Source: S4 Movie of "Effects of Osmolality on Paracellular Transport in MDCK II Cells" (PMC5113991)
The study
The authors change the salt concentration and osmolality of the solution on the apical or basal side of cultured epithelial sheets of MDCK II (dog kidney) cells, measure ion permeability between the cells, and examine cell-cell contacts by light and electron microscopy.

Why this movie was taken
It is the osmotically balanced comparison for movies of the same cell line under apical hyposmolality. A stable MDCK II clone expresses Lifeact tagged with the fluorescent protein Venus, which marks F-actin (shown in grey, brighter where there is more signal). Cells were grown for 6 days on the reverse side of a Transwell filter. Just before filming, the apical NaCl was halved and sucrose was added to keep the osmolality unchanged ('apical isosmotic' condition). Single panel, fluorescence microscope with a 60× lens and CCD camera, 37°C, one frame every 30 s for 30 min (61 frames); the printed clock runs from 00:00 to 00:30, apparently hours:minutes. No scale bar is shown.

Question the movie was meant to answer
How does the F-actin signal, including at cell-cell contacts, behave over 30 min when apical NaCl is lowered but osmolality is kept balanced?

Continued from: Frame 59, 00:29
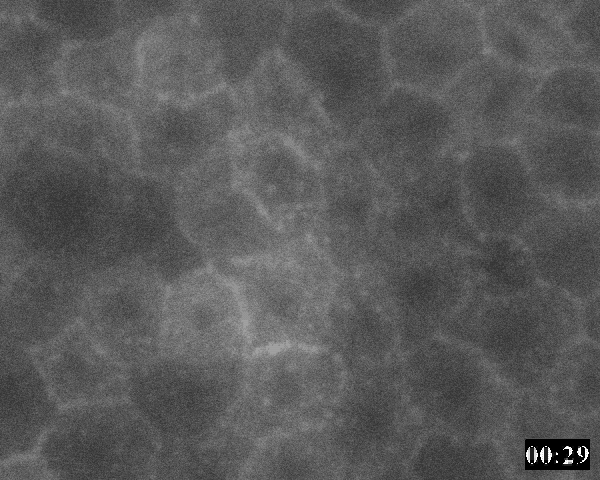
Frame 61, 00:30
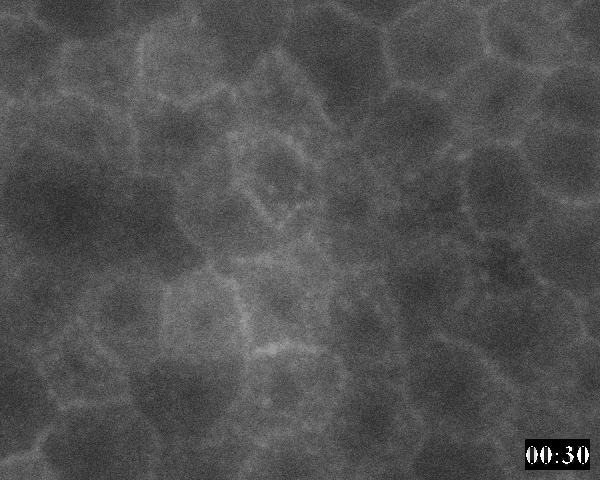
The sheet ends filming with the layout it began with: after 30 minutes in low apical NaCl, the cells keep their neighbours and vertices, and no contact has opened or formed a bright ring. Over this last minute Lifeact-Venus dims slightly. The V at the lower end of the upper central cell stays clear along one arm, and its beaded second arm looks firmer in the last frame; the two inner foci remain beside it. The foci may lie close to belt height, which keeps their identity as microvilli uncertain.

The thick curved border has not kept its original arch. Its rise above the line joining its ends has dropped by about a third since 00:00, a slow, local reshaping. With osmolality balanced, halved salt therefore produces no widespread swelling, junctional contraction or ring formation here. Any such remodelling under apical hyposmolality would more likely depend on water entry than on the salt gradient itself. Fast filament turnover, small height changes or a response before filming could have escaped detection.

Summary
MDCK II cells form a sheet whose tight junctions regulate paracellular ion passage. An F-actin belt, reported here by Lifeact-Venus, supports the contacts. Halving apical NaCl creates an ion gradient, while sucrose limits osmotic water entry. At 00:00, after the solution change, the sheet is confluent, with clear polygonal outlines and foci among the central cells. Contacts lose roughly a third to two thirds of their contrast by about 00:04 and stay weak until about 00:10. Many then recover slowly, most clearly by 00:20–00:24. This slow cycle probably reflects focus, with possible changes in the belt. It is separate from nine sudden sheet-wide brightenings and three drops, each within half a minute, which hardly alter contact contrast and so probably come from illumination or camera background. Between jumps the signal fades, fast at first and then slowly, as bleaching would. Neighbours stay together throughout, without obvious swelling, gaps or contraction, as the field drifts by about a seventh of a cell width. The thick curved border flattens gradually, mostly after 00:19.

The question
The movie answers this largely for pattern, but not for amount. Under isosmotic low apical NaCl, the junctional F-actin network keeps its layout for 30 min. The companion hyposmotic Lifeact movies differ clearly: bright rings or patches form at contacts within minutes, as around 00:06 in each, and shrink or disappear over the next few minutes. A search that finds these repeatedly in both finds none here after the first minute, nor in the isosmotic claudin-2 movie. This supports water entry, rather than low salt alone, as the trigger for the rings, although few movies are compared. F-actin amount remains unsettled because brightness jumps, fading and focus all alter intensity. One plane cannot measure cell height, there is no pre-switch frame, and swelling, which takes seconds in isolated rat collecting duct [PMC2809319], could have preceded filming.

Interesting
1. Bright foci around the lower central cell weaken in the first minutes, like the contacts, but do not recover when many contacts do. This could mean local loss of microvillar or cortical actin, or a focal plane that settled nearer the belts. Confidence in real loss is low. Confocal z-stacks with ezrin labelling, before and after the switch, could test it.

2. The thick curved border stays brighter than most contacts, and its arch falls by about a third after drift correction. It could carry extra junctional tension, or bow less as pressure between its two cells evens out. I am confident in its prominence and fairly confident in the flattening, but a change of focal height could contribute. Myosin II imaging, laser cutting of the border and z-stacks could test this.

3. Neighbouring cells differ lastingly in Lifeact-Venus brightness despite coming from a stable clone. Variable expression, actin content or cell height could explain this. I am confident in the difference, not its cause. A volume marker, phalloidin and anti-GFP staining that recognises Venus would separate these.

